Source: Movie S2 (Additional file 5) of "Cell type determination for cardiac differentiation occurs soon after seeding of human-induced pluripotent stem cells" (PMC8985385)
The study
The authors direct hiPS cells (line PENN123i-SV20) toward cardiac cell types with a monolayer protocol of small molecules and growth factors, which yields a mixture of cardiomyocytes and non-cardiac cells. They use DNA barcodes, single-cell RNA sequencing and RNA FISH to ask when cell type is determined.

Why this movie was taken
It is a short live recording of a differentiation well on day 12, made just before the cells were fixed in place for single-molecule RNA FISH of cell type markers, to document the prevalence of contractile activity. For RNA FISH, cells were seeded on Geltrex-coated 8-well chambered coverglass; the cultures form multiple cell layers. Single panel, greyscale brightfield, 4x objective, no fluorescent marker. Movie S1 has the same caption; the paper does not say how the two differ. No drug treatment or genetic comparison is described. Frame interval, duration and scale are not given, and no clock or scale bar is visible in the frames supplied.

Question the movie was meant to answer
Is there contractile activity in the well at this stage, and if so, where and how widespread is it?

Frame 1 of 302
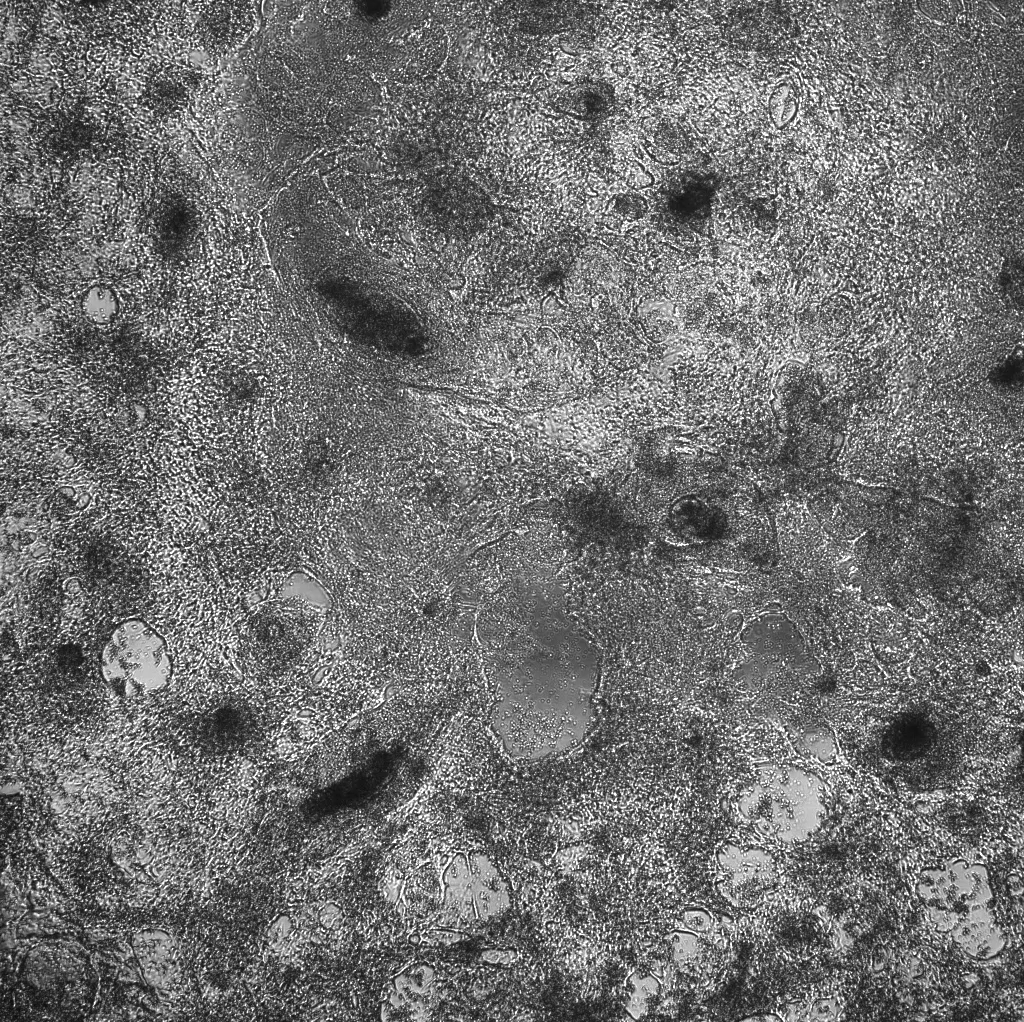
By day 12 of directed differentiation, this hiPS-derived culture should be a mixture of cardiomyocytes and non-cardiac cells. In such cultures, immature cardiomyocytes typically fire spontaneously: membrane depolarisation lets calcium in, the sarcoplasmic reticulum releases more, and calcium bound to troponin lets myosin pull on actin in the sarcomeres. Gap junctions pass the depolarisation between neighbours, so coupled cells shorten nearly together, while adhesions drag along non-contractile cells and matrix. The movie asks whether such beating occurs here and how far it spreads before fixation for RNA FISH.

The cells have built a nearly continuous, multilayered tissue. Without labels, contrast comes from thickness and light scattering: the granular areas are probably densely packed cells, and the dark, rounded or elongated masses are thick aggregates or ridges that block light, possibly with trapped debris. Smoother, thinner-looking areas lie beside the large elongated mass and around the central opening. Sharp-edged gaps, most numerous in the lower part of the field, interrupt the sheet, and bright strands along some borders may be folds or tissue under tension. None of this identifies cardiomyocytes, because stromal cells can also pile up and pull the sheet taut. One frame cannot show beating; rhythmic, reversible displacement in later frames would.

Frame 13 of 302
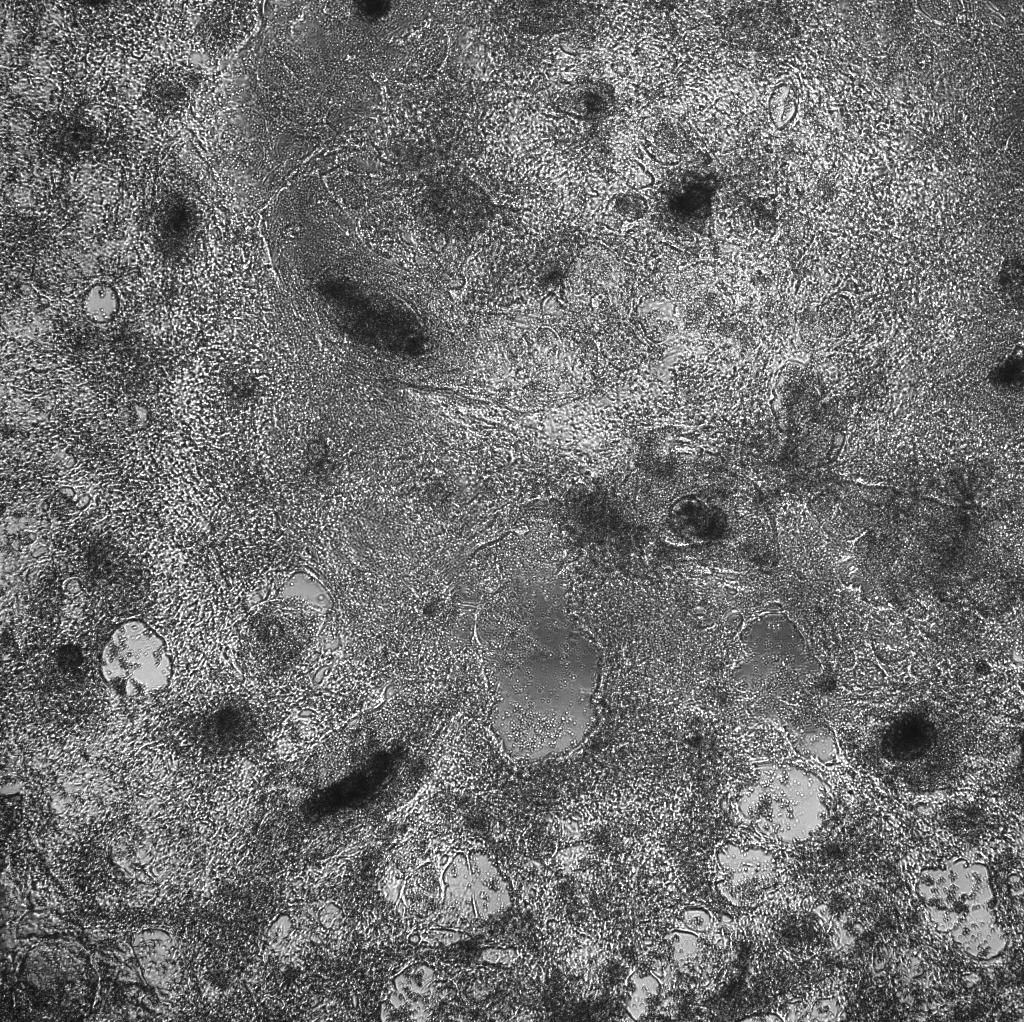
The culture is contracting: one part of the sheet shortens while another already gives way, as expected of cardiomyocytes caught in mid-beat. Within the first few frames the far-right tissue draws into a star-shaped pucker with strands converging on its centre, and the round, dark aggregate in the lower right is pulled along with its surroundings. On the left the movement runs the other way. The rounded aggregate, which first holds its place, slides back away from the lower part of the field by about half a tenth of its width, and the tissue toward the upper-left corner goes with it. That part was probably already shortened when the recording began and is now letting go.

The small patch below the large elongated mass shifts toward the middle of the sheet as it sharpens into a ring, so it may be pulled by tissue still shortened there, with some change of focus. The lower elongated mass and the margins of the central opening hardly move, which rules out whole-field drift. Motion reaches most of the field, but passive neighbours must account for part of it, and one event does not yet show a rhythm.

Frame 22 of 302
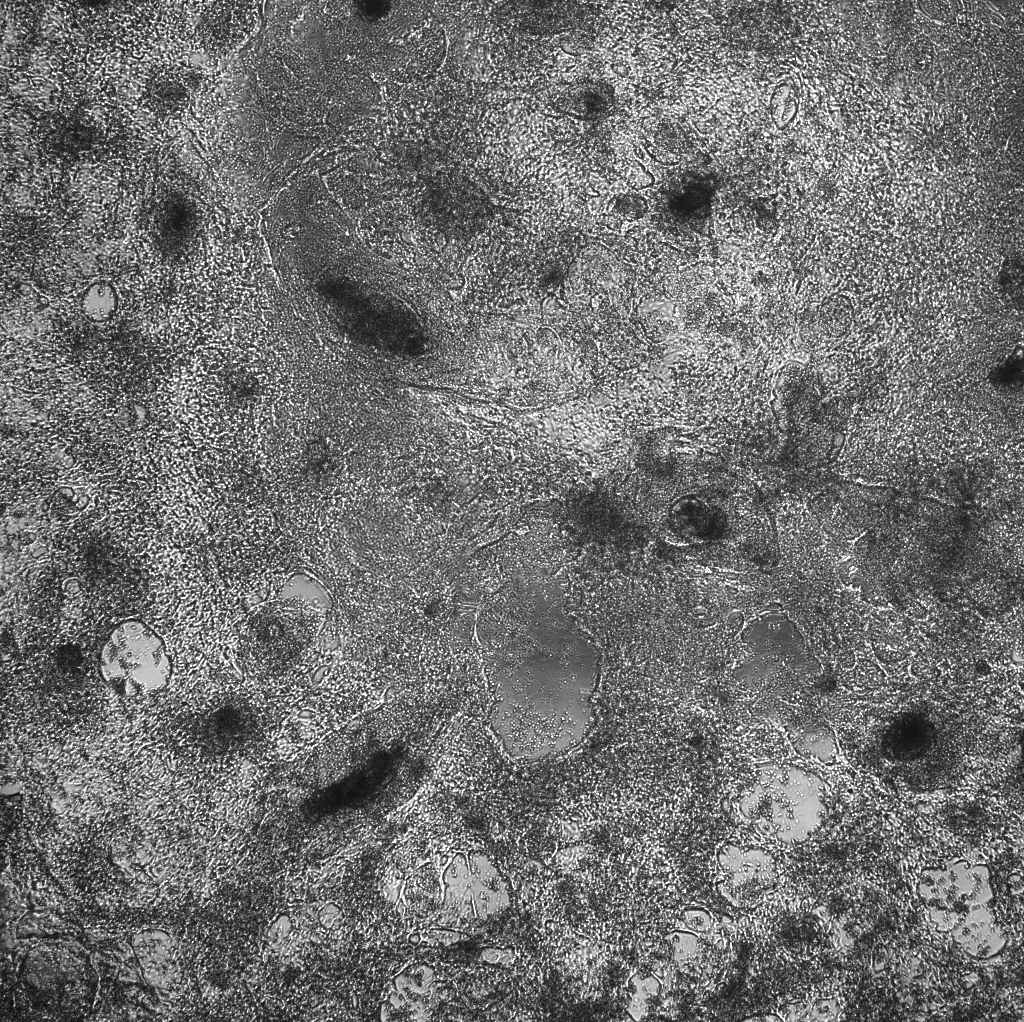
The left and centre of the culture relax, while the far right stays shortened. The rounded aggregate and the oval gap below it slide back outward and upward and have almost stopped by the end. The ring-like patch below the elongated mass returns from its shift toward the middle and softens into a smear. The tissue beside the central opening and the round, dark aggregate in the lower right follow, so the release spreads from left to right. The likely cause is calcium being pumped back into the sarcoplasmic reticulum and out of the cells, so that cross-bridges detach and stretched matrix recoils.

The star-shaped pucker on the far right does not loosen in these frames. Its cells may clear calcium later or work against a different load; a standing fold held by steady actomyosin tension is still possible there.

The shape the tissue returns to is reached within about ten frames and by many structures together. That speed and coordination fit a twitch in coupled cardiomyocytes better than slow stromal pulling.

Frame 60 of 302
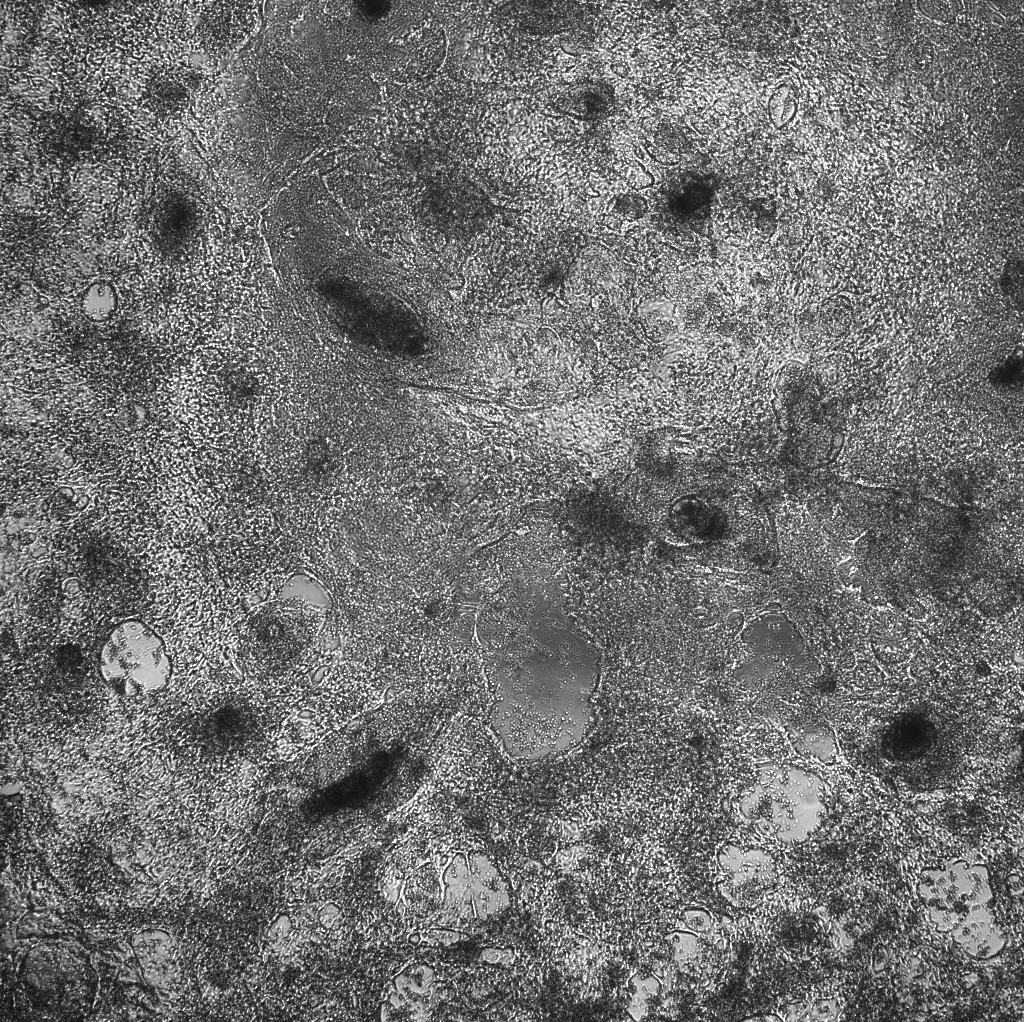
The beat ends on the right, and the whole sheet then rests. In the first third of the interval the upper-right tissue lets go, and a few frames later the far-right pucker loosens, loses its sharp centre, and the strand running into it extends farther outward. The neighbouring folded tissue regains clear margins. The alternative of a standing fold is therefore wrong for this site.

Relaxation has now passed across the sheet from left to right, the far right letting go roughly 15 frames after the left. The right-hand cells may have been activated later, stayed shortened longer, or both.

From about frame 36 to frame 60 nothing moves beyond noise, on the left, right or centre. Such a rest is what spontaneously active cardiomyocytes show between beats, when cytosolic calcium is low and pacemaker currents slowly bring the membrane back toward threshold. The release was quick and nearly complete, which makes slow stromal tension a poor explanation. A second contraction is still needed to show rhythm.

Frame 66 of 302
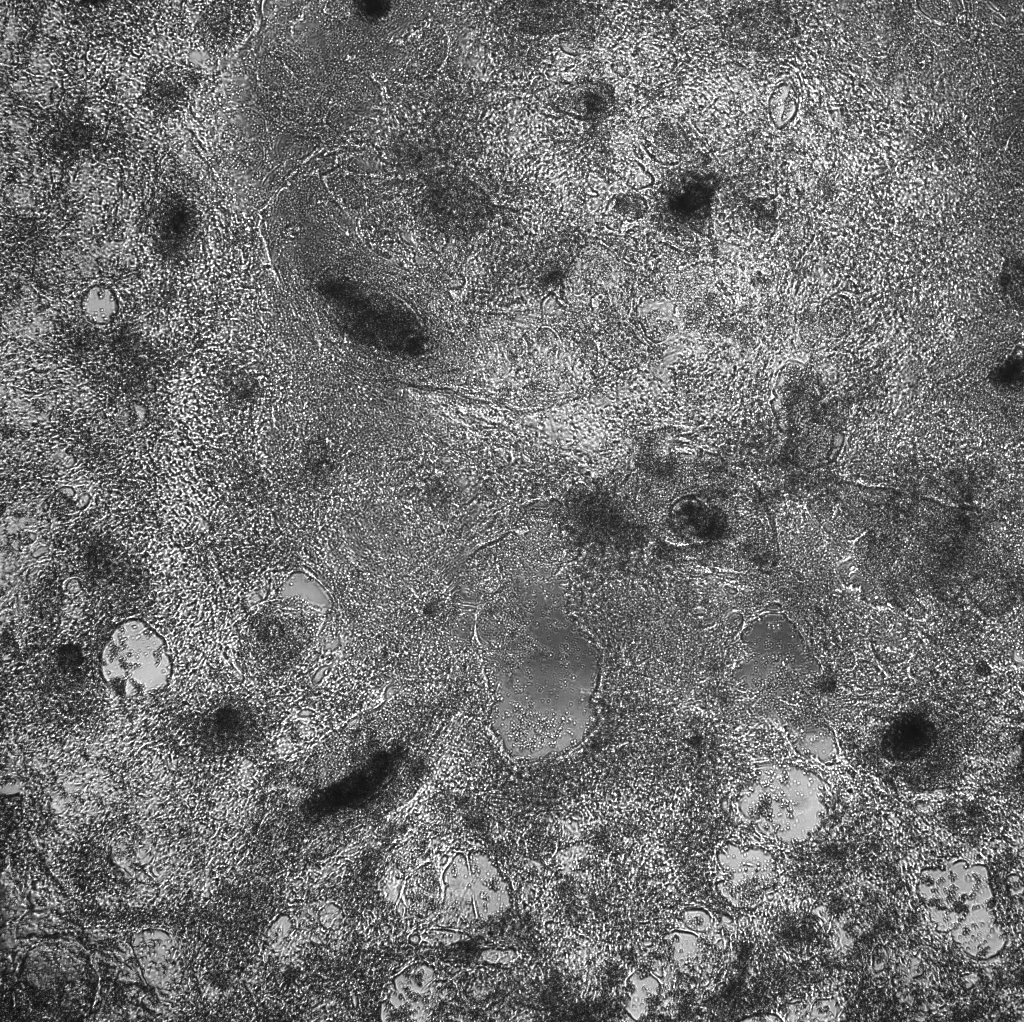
The sheet contracts again, and the contraction enters from the upper left. Tissue toward the upper-left corner moves within the first two frames. The left side follows about two frames later: the rounded aggregate is pulled toward the lower part of the field by about a tenth of its width, and the oval gap moves with it and slightly toward the middle of the sheet. Even the large elongated mass is tugged a little toward the left side. The central tissue is part-way into its movement by the end, whereas the far-right pucker is still open.

An abrupt onset after a long rest fits pacemaker depolarisation reaching threshold, followed by calcium release in coupled cells. The progression from left to right fits excitation passing through gap junctions, although contraction can start at sites that do not follow the order of electrical excitation in such sheets [PMC7511828], so the motion is only an indirect map of conduction.

About half the field is displaced by the end, far more than a single patch. The central opening and the lower elongated mass move very little, and some of the displaced tissue is probably only dragged.

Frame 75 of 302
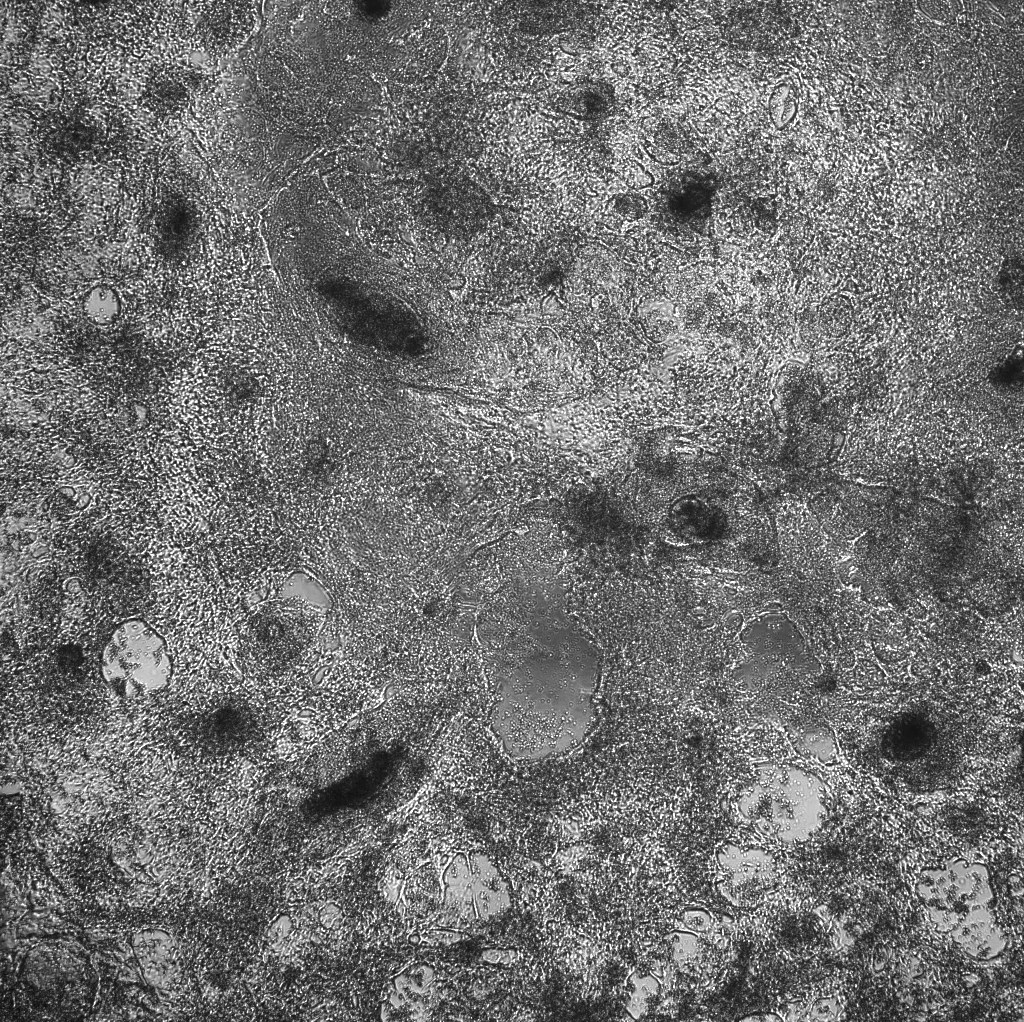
The contraction reaches the right side and becomes nearly field-wide. The lower-right tissue, with its round, dark aggregate and the neighbouring gap, moves first, and about a frame later the star-shaped pucker on the far right draws in again, its centre darker and the strand running into it ending closer to that centre. It takes about five frames from the left side's onset to reach the far right. By the middle of the interval almost two-thirds of the field is displaced and holds, as expected while calcium keeps cross-bridges cycling.

Gathering, release and renewed gathering at the same site are hard to explain except by repeated contraction of calcium-activated sarcomeres.

Toward the end the rounded aggregate and the oval gap on the left move a further small step toward the middle of the sheet, as tissue in the upper-left corner begins to let go. The first region to shorten thus seems to be the first to relax, and still-active tissue may then stretch it.

The central opening and the lower elongated mass barely move, perhaps because cells there are non-contractile or firmly anchored.

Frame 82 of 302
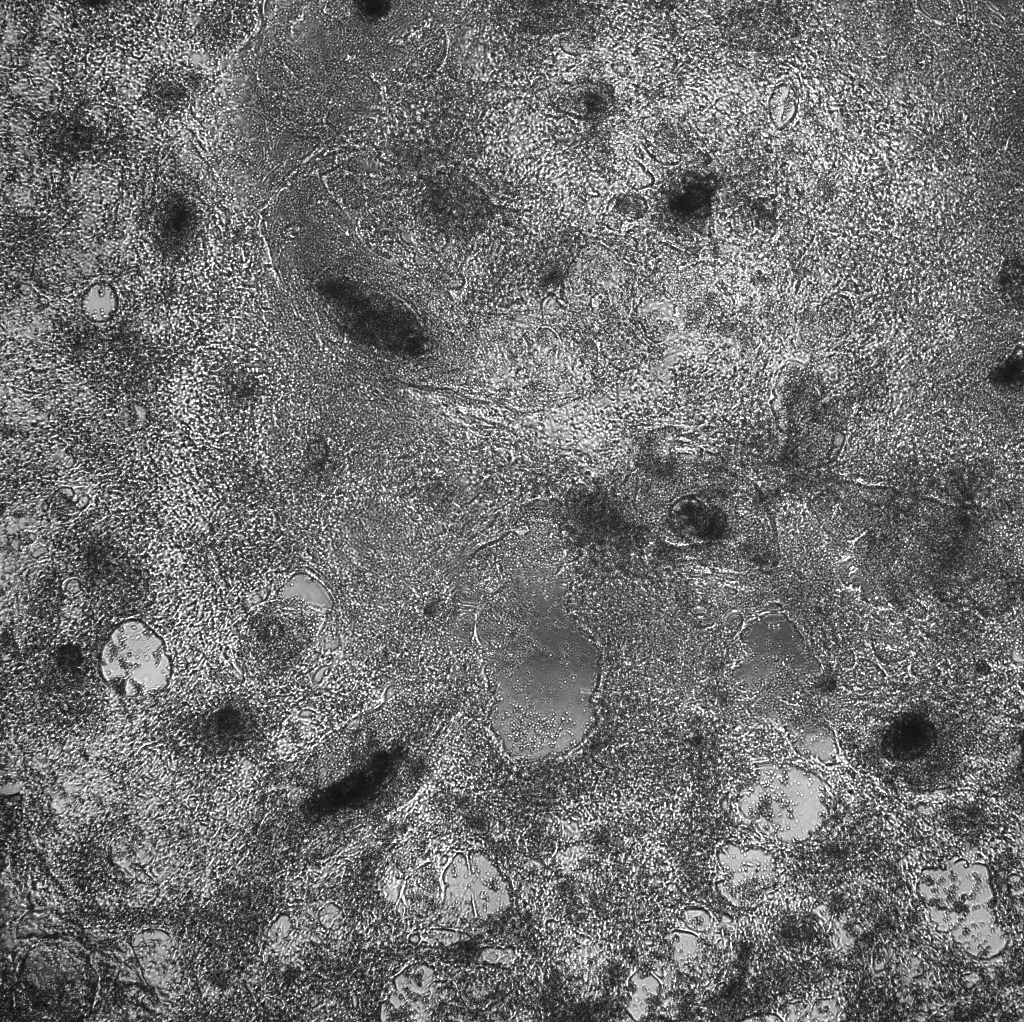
The left side relaxes while the right side stays fully shortened. The oval gap and the rounded aggregate slide back outward and upward, losing about four-fifths of their displacement in these few frames, and the upper-left corner is already close to rest. This is probably calcium clearance and elastic recoil in the part of the sheet that contracted first. The far-right pucker and upper-right tissue have not begun to release.

The small patch below the elongated mass is not following the left side back to rest. It is carried toward the middle of the sheet, past its resting position, and sharpens from a dark smear into a ring. The elongated mass is drawn the same way. Both had been tugged toward the left at the onset of the beat, so the balance of pull has reversed: the left no longer holds, and tissue farther right still does. The ring is therefore more likely tissue being stretched and moved through focus than the peak of local shortening.

Comparable tugging between regions is known in hiPSC-cardiomyocyte layers on rigid surfaces, where it gives multiphasic motion [PMC9299844]. The central opening barely moves.

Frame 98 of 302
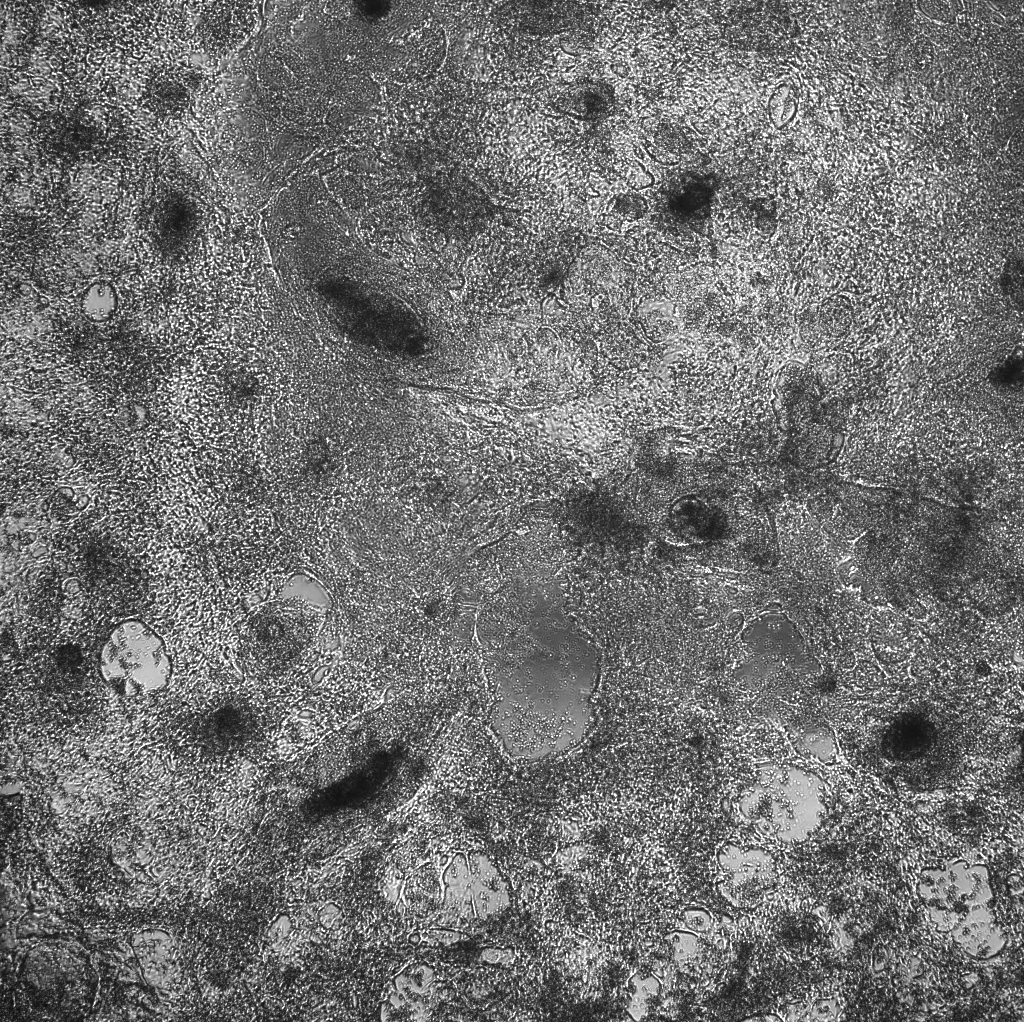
Relaxation sweeps from the centre to the far right, completing a full beat. In the first few frames the ring-like patch below the elongated mass returns from its shift toward the middle and softens to a dark smear, as the tissue pulling it lets go. The central tissue and the lower-right tissue with the round, dark aggregate release at about the same time. The upper right and the far-right pucker hold until near frame 94 to 97, then open quickly: the pucker's dark centre softens, and the strand running into it extends farther outward.

The far right started shortening about five frames after the left but let go about 16 frames after it, so it stayed shortened for roughly 29 frames against 18 on the left. A conduction delay alone would shift both events equally. The right-hand cells probably have a longer action potential, slower calcium clearance or a different load; motion cannot say which.

The sheet regains its resting form, so this is elastic, reversible contraction rather than slow stromal remodelling. The interval to the next beat is still needed before calling it a rhythm.

